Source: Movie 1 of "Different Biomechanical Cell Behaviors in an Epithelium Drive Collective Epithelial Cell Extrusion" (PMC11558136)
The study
The authors grow epithelial cell lines together as flat layers and test how differences in the level of the junctional polarity protein aPKCi (atypical protein kinase C iota), and in mechanical properties, affect the way the cells arrange themselves. They use live imaging, force measurements and staining.

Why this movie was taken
It is the basic mixing test within one cell line. Wild-type MDCKII cells (dog kidney epithelium, unlabelled) are mixed 50:50 with MDCKII cells carrying doxycycline-inducible GFP-aPKCi, on a 2D glass substrate. A companion movie uses GFP-CAAX, a plasma membrane reporter, as control. Left panel: phase contrast, showing all cells. Right panel: GFP fluorescence in grey; brighter cells carry GFP-aPKCi. The panels appear to show the same field. One frame every 10 min; 394 frames, so about 65 h if none are missing. No clock is printed, and the time of the first frame after seeding is not stated. Scale bar 100 µm.

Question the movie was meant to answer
How are GFP-aPKCi cells and wild-type cells arranged relative to each other over time, and what happens to individual cells of each type?

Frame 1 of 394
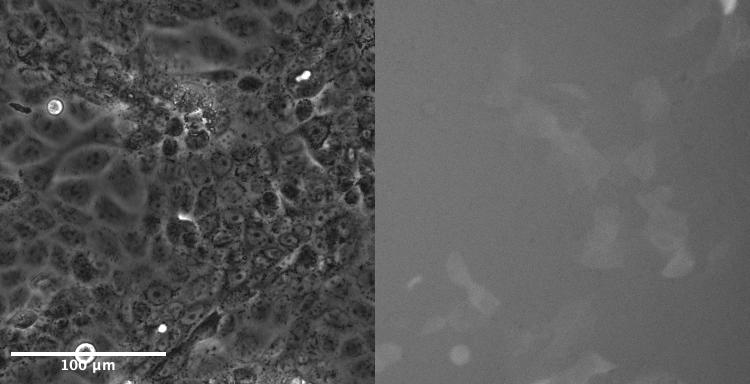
MDCKII cells, a kidney tubule line, build a one-cell-thick sheet. E-cadherin junctions couple neighbours' actomyosin, tight junctions seal the sheet, and crowded or dying cells can be squeezed out without opening a gap. aPKCi works with Par6, Par3 and Cdc42 at the apical domain and junctions to set polarity. In other studies, junctional aPKC also phosphorylates ROCK and removes it from junctions, lowering contractility there. Extra GFP-aPKCi could therefore alter tension or adhesion where the two cell types meet. The test is whether genetically similar neighbours then stay intermixed, sort apart, or lose cells of one type.

The sheet is already nearly continuous but not uniform: broad, flat cells lie beside smaller, tightly packed ones, so density and spreading are still uneven. GFP-aPKCi cells sit as singles, short chains and small clusters directly against unlabelled cells. Fewer than half are clearly fluorescent, probably because induction is weak or variable, so some dim cells may be carriers. The signal fills whole cell bodies, and no junctional enrichment can be resolved. A few cells are rounded and phase-bright, one of them GFP-positive; they could be dividing, dying or poorly attached. A granular patch among compact, dark cells may be remains of a dead cell.

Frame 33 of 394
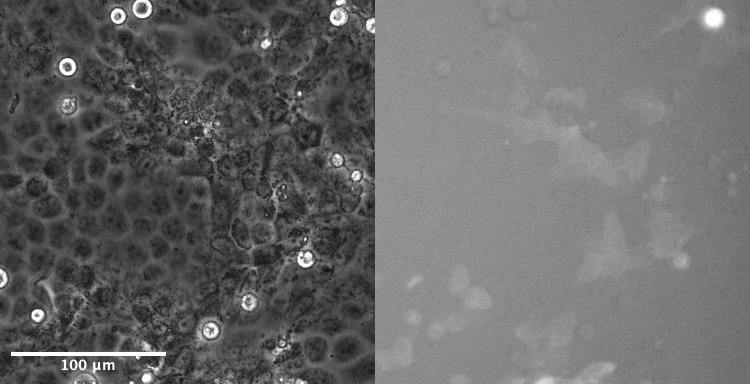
The sheet is shedding cells while staying closed, and a neighbouring unlabelled region is dividing its way into a more mature epithelium. Over about 5 h, rounded, refractile cells go from a handful to more than a dozen. Many stay rounded for hours, far longer than the roughly one hour typical of mitosis, so most are probably extruded or dying cells resting on the layer. The GFP-positive rounded cell noted at the start also appears to persist, which argues against division.

Both populations contribute. Two unlabelled cells bleb and round up within the first 2 to 3 h, and two GFP-aPKCi cells round up later, one at the end of a cluster. Their brightening probably reflects a thicker cell body rather than new expression. Preferential loss is not established.

The unlabelled patch replaces broad cells with compact, regular cobblestones. Several of its cells round up dark, then split within about 20 min into two dark daughters with a bright line between them, so division is supplying the crowding. Most GFP-aPKCi cells remain irregular singles, pairs or short chains among unlabelled cells; one elongated pair becomes compact but stays adjacent. No clear sorting has occurred yet.

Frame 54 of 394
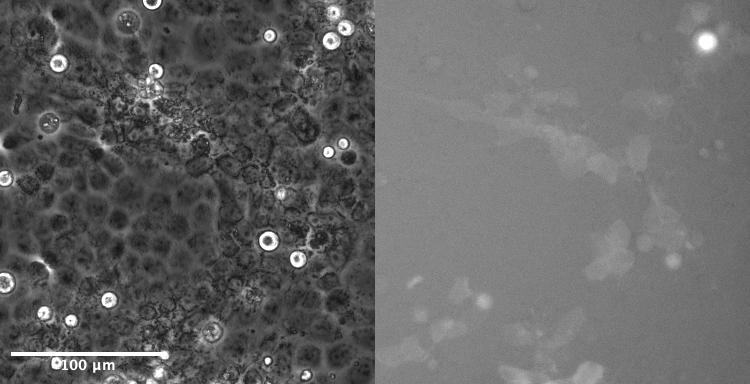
Cells are still dying and leaving the sheet while the unlabelled patch goes on dividing. Beside the lower GFP-aPKCi cluster, one cell breaks into bright blebs and within about 40 min is a refractile sphere with faint signal, so it may be a weak carrier. A faint carrier above the elongated chain likewise pulls together into a weakly GFP-positive sphere. A cell of the GFP-aPKCi pair to the lower left contracts and stays rounded for about 2 h, too long for ordinary mitosis. An apparently unlabelled cell beyond the cobblestone patch rounds similarly, so loss still involves both types.

Several rounded cells swell, turn granular and lose refractility, probably because their membranes are failing, which strengthens the view that they are dead.

The unlabelled patch holds its cobblestone packing. The brief bright creases within it are cell divisions: a cell darkens and rounds, and 10 to 20 min later two dark daughters lie on either side of a bright line that fades within an hour. New cells therefore enter the wild-type areas while others are shed nearby. Surviving GFP-aPKCi cells shift shape but keep their neighbours, with no clear sorting.

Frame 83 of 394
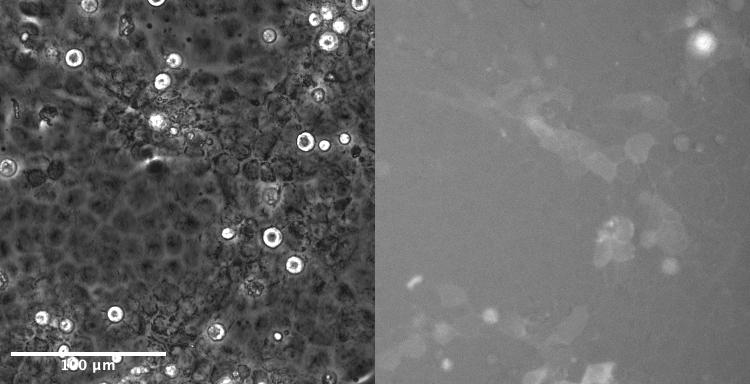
The granular parts of the sheet keep losing cells, and over these roughly 5 h several losses involve or touch GFP-aPKCi cells. On the elongated GFP-aPKCi chain, GFP brightens locally just before a refractile sphere appears there; it stays round for over 3 h and turns grainy with small fragments beside it, which suggests death. A cell at the edge of a GFP-aPKCi cluster apparently blebs and shrinks to a small refractile body, while bright GFP puncta and crescents appear at or next to it, perhaps condensed cytoplasm or debris taken up by neighbours. Another small GFP-positive round cell appears in the lower group.

A large new sphere in the granular zone has little GFP, so loss is still not exclusive. Two swollen corpses collapse into dark remnants, consistent with lysis.

The unlabelled cobblestone patch stays intact, shows almost no losses and adds cells: at least four of its cells split into paired daughters here, so it should be pressing outward on the zone that is losing cells. Such crowding, or looser packing, could explain where losses fall as well as aPKCi could. Remaining GFP-aPKCi cells form slightly more compact groups but do not sort.

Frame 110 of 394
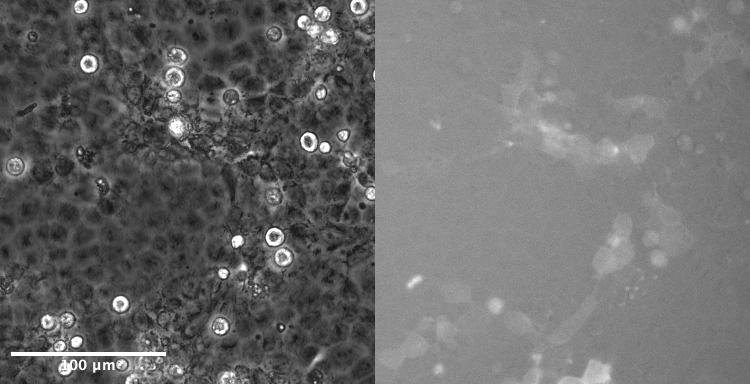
The GFP-aPKCi cells are tightening into clumps and stretched strands between expanding areas of regular unlabelled epithelium. Cobblestone packing is now clearer above the granular zone and beyond it to the lower right, leaving the irregular cells in a narrower belt where many GFP-aPKCi cells lie. The long chain shortens, bends and joins the carrier beyond its end. A bright crease at the patch border, persisting for about an hour, lies over the brightest GFP in the chain, so a carrier there may be compressed or starting to round up. Another carrier thins into a strand toward the nearby cluster, perhaps stretched between neighbours. Differences in contractility or crowding could drive this; it is local clumping, not clear sorting.

Death continues. The brightest GFP sphere disappears in both channels within 10 min, by detachment or lysis, and scattered GFP puncta match fresh fragments below the cluster. Near the patch's edge a cell with no detectable GFP darkens, blebs and fragments within about 30 min, and it flashes brightly in the GFP channel for a single frame as it does so. Brightness at the moment of death therefore does not identify a carrier. A new sphere in the upper granular zone darkens within about 2 h, consistent with membrane failure. The patch divides again, with a crease between new daughters lasting over an hour.

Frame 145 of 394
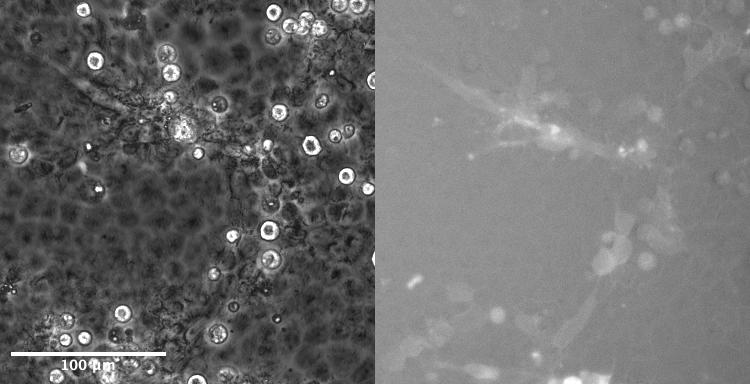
The GFP-aPKCi cells are being drawn out into a taut-looking strand while carriers within and beside it die. Over the first 2 h the carrier under the border crease rounds up, then within 10 min it bursts into a very bright sphere and trail, leaving two shrinking GFP puncta in the gap. The crease was therefore probably the first sign of this cell being squeezed out.

From about 3 h into this interval, a narrow GFP-positive extension becomes clear, running from the chain across the unlabelled epithelium. Matching parallel lines appear in phase, so the cells really are elongating. Brighter, thin branches at the chain's core suggest narrowed, thickened cell bodies. Traction between neighbours, contraction of the chain or crowding by the cobblestone areas could each do this, and the movie does not separate them.

The carrier just above the chain shrinks to a GFP-positive refractile sphere by the end. The one at the chain's far end keeps its shape until the last hour, then breaks into bright puncta where small refractile bodies appear, probably apoptotic fragmentation. An early new sphere farther out carries little GFP, so loss remains shared.

The unlabelled cobblestones keep dividing and stay closed, and the lower carriers still touch wild-type cells without clear sorting.

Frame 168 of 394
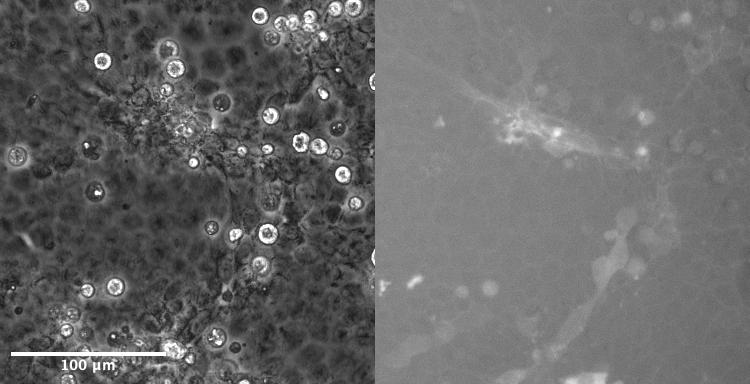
The lower GFP-aPKCi cells are now drawing into a narrow strand along the seam between two unlabelled cobblestone areas. At the start, a small cluster and a separate elongated carrier lay along this line; over nearly 4 h the cluster tapers and meets that cell, making a nearly continuous strand. Brief bright creases flank it late in the interval, suggesting the seam is pulled or squeezed. Both strands could reflect carrier contractility or crowding by compact wild-type cells, which are still dividing on either side. They strengthen the case for local segregation, although carriers still touch wild-type cells.

Beyond the strand's lower end, folds converge on one point and a large, irregular refractile body stands there within about 30 min, as expected if neighbours close beneath an extruding cell. A bright GFP punctum had lain at this site for hours beforehand, while the new body itself carries little GFP, so the extruding cell may not be a carrier.

The upper chain draws in its side branch while the refractile heap at its core breaks into grains, probably dying material. One small sphere drifts across the intact cobblestones without disturbing them, which supports loose corpses lying on the sheet.

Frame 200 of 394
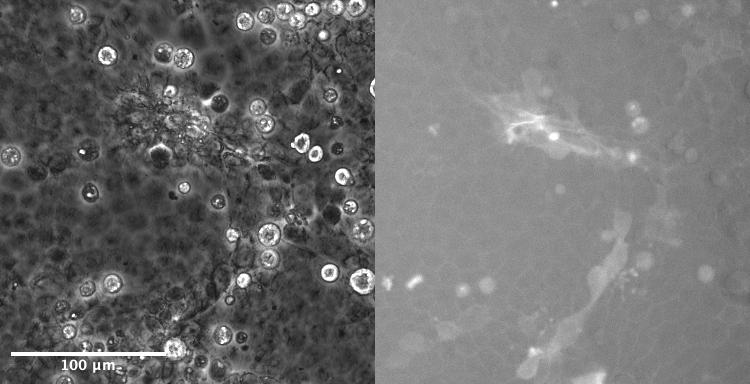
The GFP-aPKCi cells stay confined to two strands, which are condensing as cells beside them die. Over about 5 h the upper chain's long, thin extension fades, partly returning by the end, while its core stays bright, granular and only about 70 µm long. Its summed GFP rises by roughly a third, so GFP-aPKCi is probably still accumulating there as well as being packed into thicker cells. The chain may be contracting, or its outer carriers may be losing anchorage.

The lower strand stays continuous and gains a rounded lobe at its far end. The irregular body there rounds into a persistent refractile sphere, supporting extrusion. In the last hour, a dim carrier beside this strand largely disappears where a grape-like cluster of blebs appears, probably apoptosis. GFP puncta also appear along the strand near a new refractile sphere. A large sphere arriving from outside the field shows little GFP, so loss remains shared.

The cobblestones stay closed and probably divide, since creases form between paired dark cells. The faint polygonal outlines in the GFP channel follow the phase borders of nearly all unlabelled cells and have been present for much of the movie, so general background or scattered light is more likely than weak carriers.

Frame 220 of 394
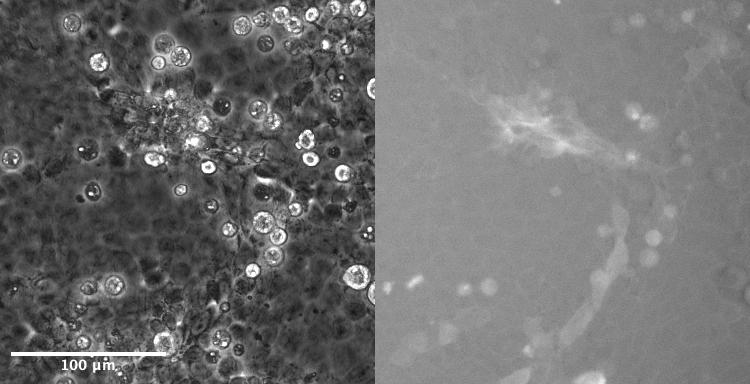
The GFP-aPKCi clumps now seem to be pulling on or being squeezed by the surrounding sheet, while dead material gathers on top. In the last hour or so, narrow dark cells and bright folds radiate from the upper heap. A crease between the two strands has lasted about 2 h and lengthens late, and folds again converge at the lower strand's end. Contraction, crowding or local lifting could each explain this.

At the heap's edge, a dark, rounded cell gives way late to lobed refractile bodies with little distinct GFP, so an unlabelled cell may be dying there. The core's bright GFP punctum and sharp branches blur and fade, perhaps because the cells lift, thin or lyse.

The blebbed carrier beside the lower strand condenses into a small GFP-positive sphere with satellites, supporting apoptosis. A larger GFP-positive sphere nearby probably drifted in, since a similar one vanishes farther out, so not every newcomer is a new death. The strands stay locally grouped and the cobblestones intact.

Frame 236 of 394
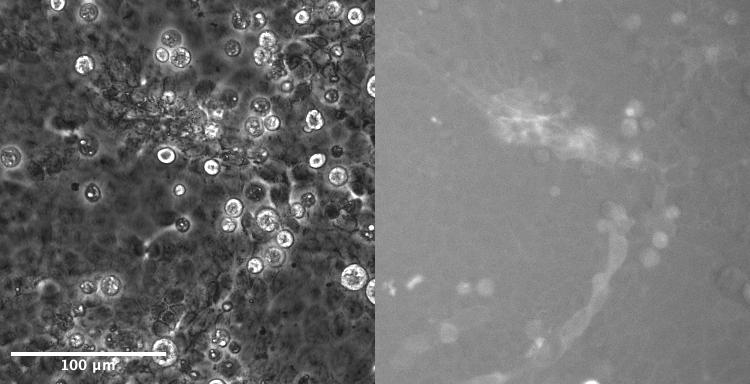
The GFP-aPKCi cell at the upper end of the lower strand is changing shape but staying attached, while a loose body settles beside it. Over about 2 h its tapered tip rounds, tilts and becomes lobed, and the strand below it stays continuous. A refractile sphere appears next to the tip, becomes angular, then rounds again, but it shows little GFP and leaves a dark ring in the GFP channel, so it is a separate cell lying on the sheet rather than the carrier. Part of the lobed look comes from this sphere and from an older, weakly fluorescent corpse overlying the tip.

The upper heap remains GFP-positive and branched, so the fading noted earlier was not wholesale lysis. Its signal becomes granular, and a new concentration beside a refractile body probably marks another condensing carrier.

An unlabelled refractile cell beside the heap turns angular for under an hour, then rounds again; it may still be alive and weakly attached, so rounded bodies are not all inert corpses. The cobblestones stay closed and keep dividing, with daughters parting across short bright creases. The seam between the strands stays creased.

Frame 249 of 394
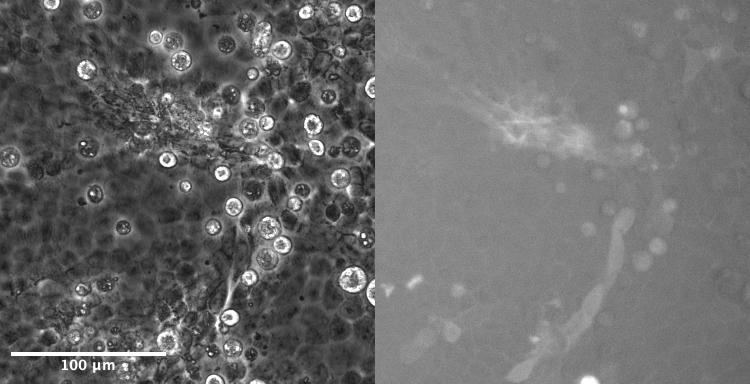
The lower GFP-aPKCi strand holds together as a smooth, intact cord, while a cell at the far end of the upper chain probably dies. One of the weakly fluorescent spheres lying against the cord's upper end drifts off over these two hours, leaving a rounded, attached tip. At the opposite end, another elongated carrier shifts into line, extending the cord.

Where the upper chain thins toward its end, lobed refractile blebs appear about 20 min before the end and condense into a round body. GFP puncta appear beside the faint extension there, suggesting apoptotic fragmentation of a carrier, although a dim GFP band still curves on toward the lower strand.

Late on, a bright crease follows the lower strand and a refractile sphere with little GFP appears beside it within about 20 min, perhaps an extrusion or a drifting corpse. Division is less likely, because the cells seen dividing in this sheet round up dark rather than refractile. Streaks in the upper heap fan outward, consistent with tension. The cobblestones remain closed.

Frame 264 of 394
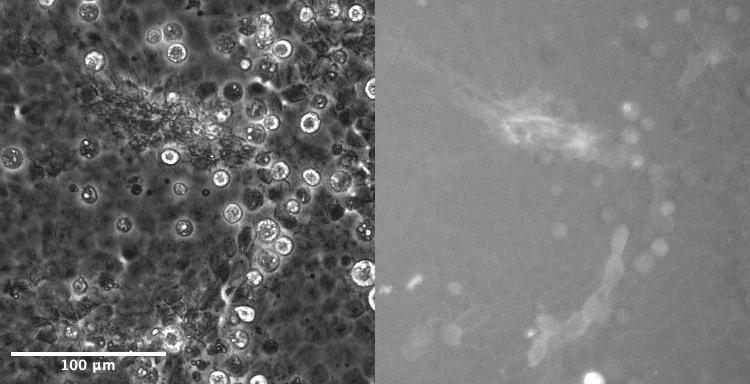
The lower GFP-aPKCi strand is shortening and bunching while its cells stay joined. Over 2.5 h both ends draw inward: the far carrier is pulled up against its neighbours, and constrictions between cells become clearer. The straight crease along the seam also shortens and becomes kinked and forked. Contraction of the carriers would fit, but so would compression by the surrounding cobblestones or a release of tension along the seam.

The low-GFP sphere beside the crease shifts off it, becomes a teardrop and extends a blunt protrusion without producing daughters. That argues against division and suggests a living, weakly attached or partly extruded cell. Another refractile cell leaves its rounded neighbour, turns angular and rounds again, so some shed cells are probably still alive.

The upper heap stays GFP-positive and streaked. A faint GFP band still curves from its end toward the lower strand, so the extension there has not wholly fragmented. The unlabelled cobblestones remain closed and are still dividing.

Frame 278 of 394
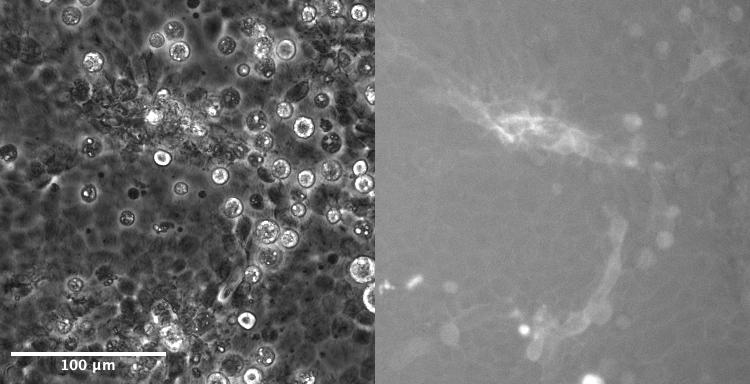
The upper GFP-aPKCi heap is lengthening while cells around it stay stretched toward it. Over these 2 h 20 min its GFP-positive area extends by about a tenth, to roughly 150 µm, without becoming narrower overall, and the pattern sharpens into a lattice with a pointed end toward the lower strand. Fine GFP streaks and narrowed cells above it fan outward together, favouring real tension or crowding over debris alone. A refractile body on the core from about halfway through lacks a separable GFP outline, so its origin is unclear.

The lower strand stays joined, but its rounded upper tip becomes blunt and lobed, and the neighbouring crease opens into a loop, consistent with changing stress along the seam. The teardrop cell beside it rounds again late, supporting a living, weakly anchored cell. In the last 20 min the GFP punctum long present at the strand's lower end flares to about twice its brightness; a dying cell or a passing corpse could do this.

On the cobblestones, a weakly fluorescent corpse collapses early and its signal vanishes, probably by lysis; the sheet beneath stays closed and divides.

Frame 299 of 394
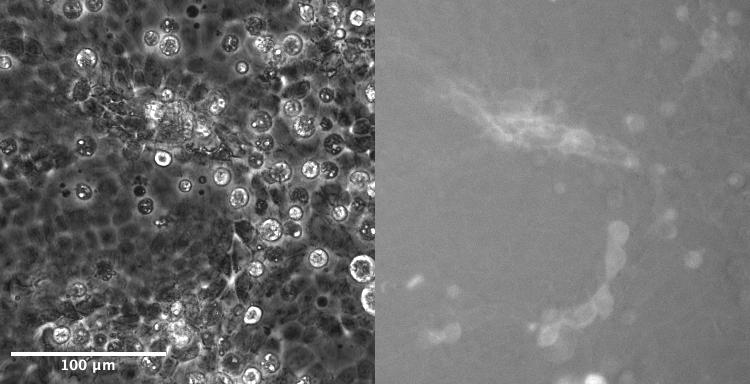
The lower GFP-aPKCi strand is changing from a smooth cord into a string of rounded but still joined cells. Its blunt upper tip rounds within about 2 h, and constrictions between cells then deepen. Dark cells framed by bright phase lines overlap the upper beads, so these carriers probably remain in the sheet and bulge while their borders deepen. The loop there becomes a branched figure converging on one point for over 2 h. Raised cortical tension, weaker carrier-carrier contact or crowding would all fit.

The flare at the strand's lower end fades within 10 to 20 min to the punctum that was there before, so no strand member was lost there.

In the last 40 min or so, a carrier beyond the upper heap becomes lobed beside new refractile bodies but stays spread, so it is reshaping rather than clearly dying. To the lower left, a refractile sphere with matching GFP appears about 20 min before the end where a faint, spread carrier had been. The upper heap gains a rounded lobe and its fanning streaks fade, perhaps as tension eases or focus shifts. The cobblestones stay closed while several cells divide, so crowding continues even in this packed sheet.

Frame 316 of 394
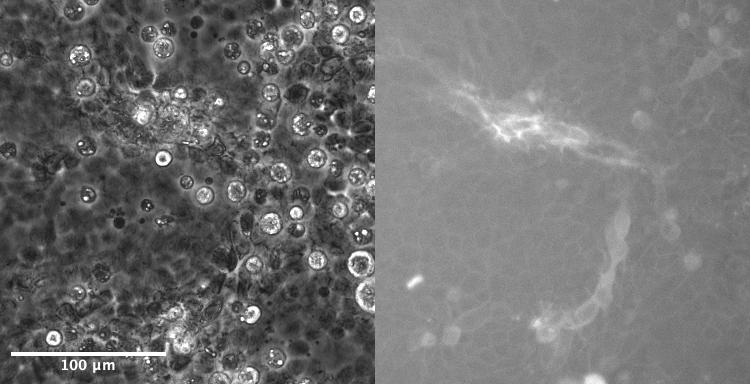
The lower GFP-aPKCi strand pulls back into a cord, so the beading was reversible and does not show its cells coming apart. Within about 1 h its rounded upper tip narrows and the constrictions fill. It then stays continuous and ends as a taper pointing toward the upper heap, as if stretched again. The GFP punctum at its lower end is bright and ragged in the last half hour, perhaps a condensing carrier or debris.

The upper heap sharpens into a bright, spiky lattice, and a new crease opens just above it late on. Renewed contraction or crowding would fit, although a focus shift probably adds to the sharpening. The carrier beyond the heap stays spread and sends out a tapered process, so it is still attached.

Faint polygonal GFP outlines cross much of the "unlabelled" sheet. They trace the phase borders of nearly every cell and have done so since early in the movie, so they are no new sign of weak, border-localised GFP-aPKCi; background or light scattered at cell edges is more likely. Loose spheres slide over cobblestones that stay closed.

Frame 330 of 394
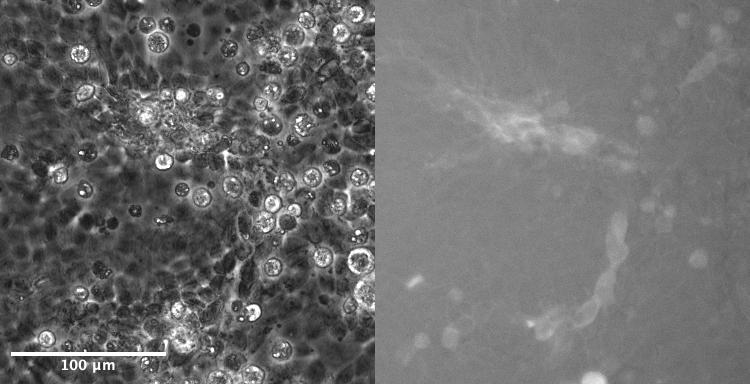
The GFP-aPKCi strands hold their places over these 2 h 20 min, but the gap between them has probably lost another weakly fluorescent cell. In the last 20 to 30 min, lobed refractile bodies appear there among older corpses, where dim carriers had lain, and merge into one large refractile sphere with matching GFP. Because no such sphere lay nearby beforehand and the lobed stage formed on the spot, local extrusion fits better than drift.

The lower strand stays joined, its upper tip turns blunt again and the waists between its cells deepen, so this looks like repeated shape change rather than separation. The crease above the heap disappears early and another opens at its lower edge late, suggesting that stress shifts locally as cells contract, crowd or lift.

The heap's spiky lattice and the faint polygonal outlines blur together, so focus probably contributes and neither shows relaxation or lost aPKCi.

Nearby, one large sphere becomes ragged and loses its refractility over about 2 h, consistent with lysis. A small low-GFP body appears on the cobblestones and turns irregular, perhaps a dying or weakly attached cell. The cobblestones beneath stay closed and still divide.

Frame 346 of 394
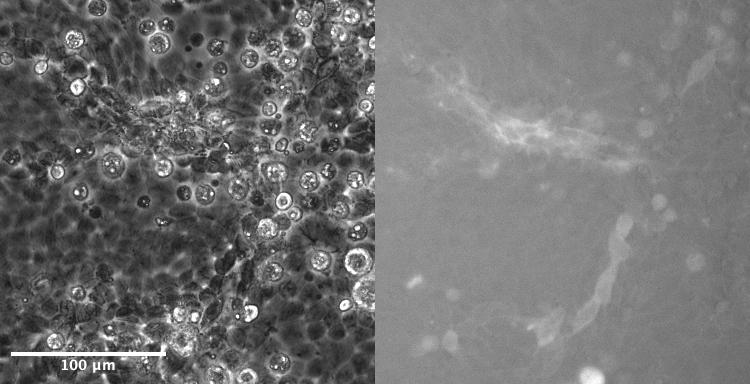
A cell lying on the upper GFP-aPKCi heap is shed to the side while the cells beneath stay drawn out. From about 20 min in, the refractile body on its core becomes lobed and slides off the edge within an hour, coming to rest as a granular sphere on the adjacent cobblestones. Away from the heap's glow it carries only weak GFP, not clearly more than many corpses here, so it may be a dim carrier or an unlabelled cell.

With the body gone, narrow cells align with the GFP lattice, and both extend toward the unlabelled sheet away from the lower strand. Fine parallel lines also spread from the heap's opposite end. That supports elongation under tension or crowding, although focus may contribute to the sharper GFP. The crease at the heap's lower edge closes early.

The lower strand straightens and its end tapers, while the lobed carrier beyond it becomes separated by a dim gap. The ragged GFP spot there dims, fitting debris better than a condensing cell. The cobblestones remain closed.

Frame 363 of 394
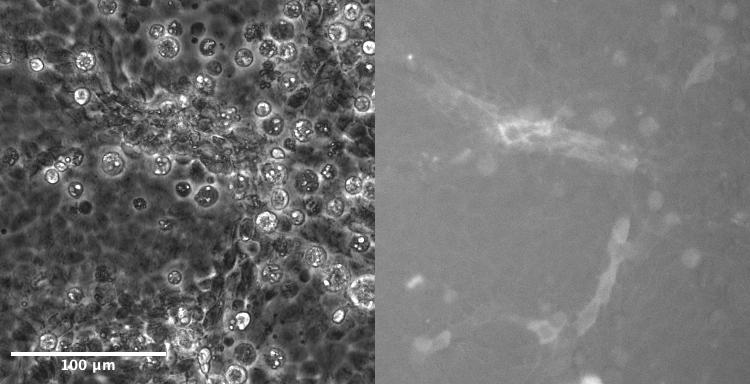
The upper GFP-aPKCi heap stays condensed, and its core now looks like compact cells outlined by GFP. After a brief blur, small closed loops persist for the last 80 min or so, consistent with aPKCi enriched at cell borders, although thin carrier processes around other cells could look similar and focus affects the detail. The bordering cobblestones form scalloped, bright-edged folds while narrow cells still fan away, as expected if the heap pulls on or is squeezed by the sheet.

The lower strand stays joined and changes little. Beside it, a dark rounded cell is followed within about 30 min by a bright crease, then by a small low-GFP sphere nearby; this may be an extrusion, and the crease later subsides.

Below the heap's outer end, refractile bodies cluster near new GFP puncta late on, probably another fragmenting carrier. A large low-GFP sphere loses its halo within about 30 min, and a GFP-positive one dulls just afterward, probably from membrane failure. The cobblestones remain closed.

